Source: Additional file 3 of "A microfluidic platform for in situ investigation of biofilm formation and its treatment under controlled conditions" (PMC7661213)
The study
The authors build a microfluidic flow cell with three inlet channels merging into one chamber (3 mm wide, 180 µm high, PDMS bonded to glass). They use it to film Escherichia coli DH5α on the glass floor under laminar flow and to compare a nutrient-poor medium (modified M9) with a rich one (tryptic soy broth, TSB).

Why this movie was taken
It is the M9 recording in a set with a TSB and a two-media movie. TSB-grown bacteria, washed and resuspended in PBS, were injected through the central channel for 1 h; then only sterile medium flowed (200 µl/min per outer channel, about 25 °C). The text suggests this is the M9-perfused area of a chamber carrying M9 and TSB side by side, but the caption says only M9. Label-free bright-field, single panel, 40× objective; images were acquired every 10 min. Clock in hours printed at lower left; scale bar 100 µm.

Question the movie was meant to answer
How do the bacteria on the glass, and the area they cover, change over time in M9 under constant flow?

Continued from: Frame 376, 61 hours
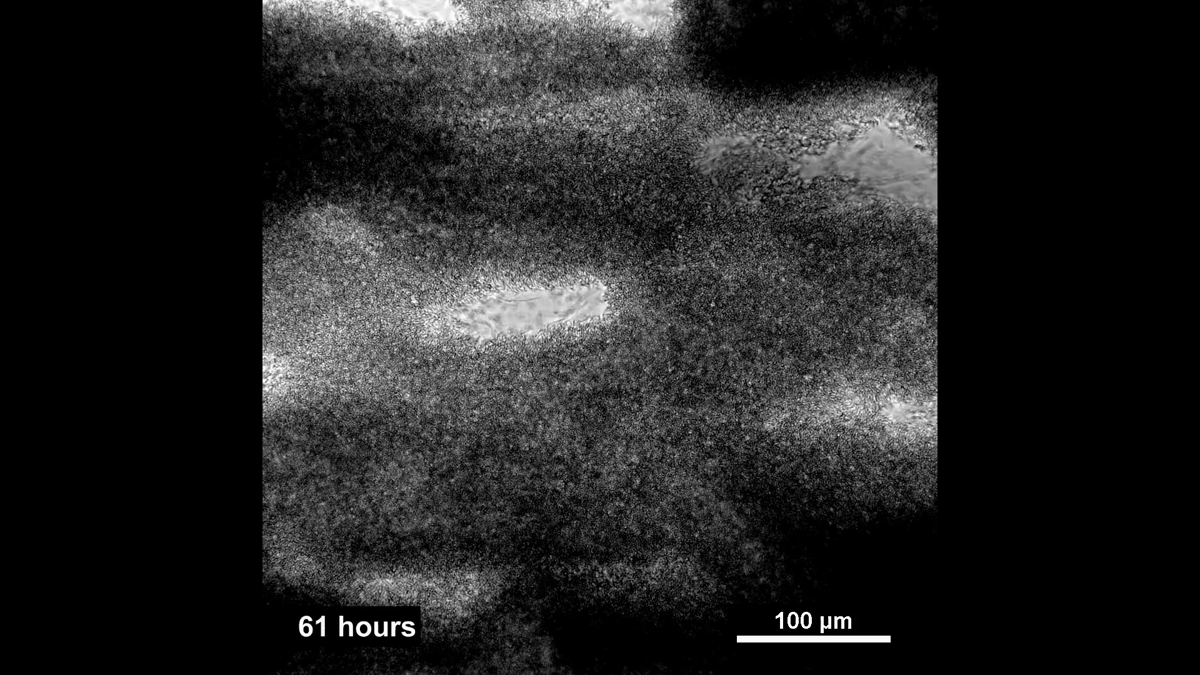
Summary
E. coli DH5α builds this biofilm from a few successful founders, as division and recapture of daughters come to exceed loss to flow. At 0 h, sparse rods and small groups lie mostly along the presumed flow axis. Until about 8 h, limited elongation only slightly exceeds abrupt loss of whole groups, while about two thirds of isolated short rods stay put without growing. From 10-15 h, a minority of groups become microcolonies of short rods. By 23-31 h their downstream sides extend into plumes while upstream edges hardly move, probably because shear carries daughters downstream, and cells settling in bare lanes start new groups. A loose clump hopping about 150 µm in the same direction at 15-18 h supports that flow axis and direction. Colonies join into bands by 39 h and merge over most of the glass by 52 h. Darkening that starts in the oldest heads spreads until 61 h while glass in the central pocket stays bright, so cells are probably stacking into layers as space runs out. Matrix may help hold them, but bright-field does not show it. Shedding continues locally, and only a few pockets remain.

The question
In M9 under constant flow, attached bacteria persist, grow after a delay and nearly cover the glass. Cells lie over about 3.6% of the glass at 0 h, 4.2% at 8 h and 5% at 15 h. Counting crowded patches as filled, colonised area is about 4% at 15 h, 12% at 23 h, a third at 31 h, two thirds at 39 h, nearly 90% at 47 h, 85-95% at 52 h and about 95% or more at 61 h. The movie answers the question clearly for the trend, but only partly for rates and causes. Cover depends on how loose patches are counted, it underestimates biomass once layers stack, and division, recruitment and loss cannot be fully separated. In the companion TSB recording, cell footprint rises about tenfold by 15 h, from 1.3 to 14%, so expansion is much slower here; the two fields started from different densities and cell lengths, so medium may not be the only cause.

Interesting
1. Founders differ sharply: few expand by 15 h, while some rods and filaments remain unchanged beside growing colonies to 39-47 h. About 65% of isolated short rods are unchanged at 15 h, against about 3% in the TSB recording, where many rods also left early. This could reflect dormancy, death, failed adaptation from TSB, or a flow-linked growth arrest like that reported in another E. coli strain at lower shear (PMC11263347). The difference is clear; its cause is unknown. Test with viability dyes, a growth reporter, M9-preadapted inocula, and a range of flow rates.

2. Colonies expand mainly downstream, and the central pocket beside a colony head is still open at 61 h: its flanks close at about 2 µm per hour together, while the head advances only about 5 µm upstream in the last 5 h. Shear may carry daughters away from upstream edges, or local flow may prevent settlement. I am confident of the asymmetry, moderately of shear as its cause. Test by mapping flow with beads, then varying or reversing it while tracking labelled lineages.

3. Early growth often makes long chains or filaments, whereas microcolonies from about 10-15 h contain short rods. In the M9 half of the two-media recording, similar chains appear within about 2 h of its first image. Daughter separation or division may recover as cells adapt to M9, or different lineages may dominate. I am fairly sure of the pattern, unsure of its cause. Test with membrane and FtsZ labels plus lineage tracking.

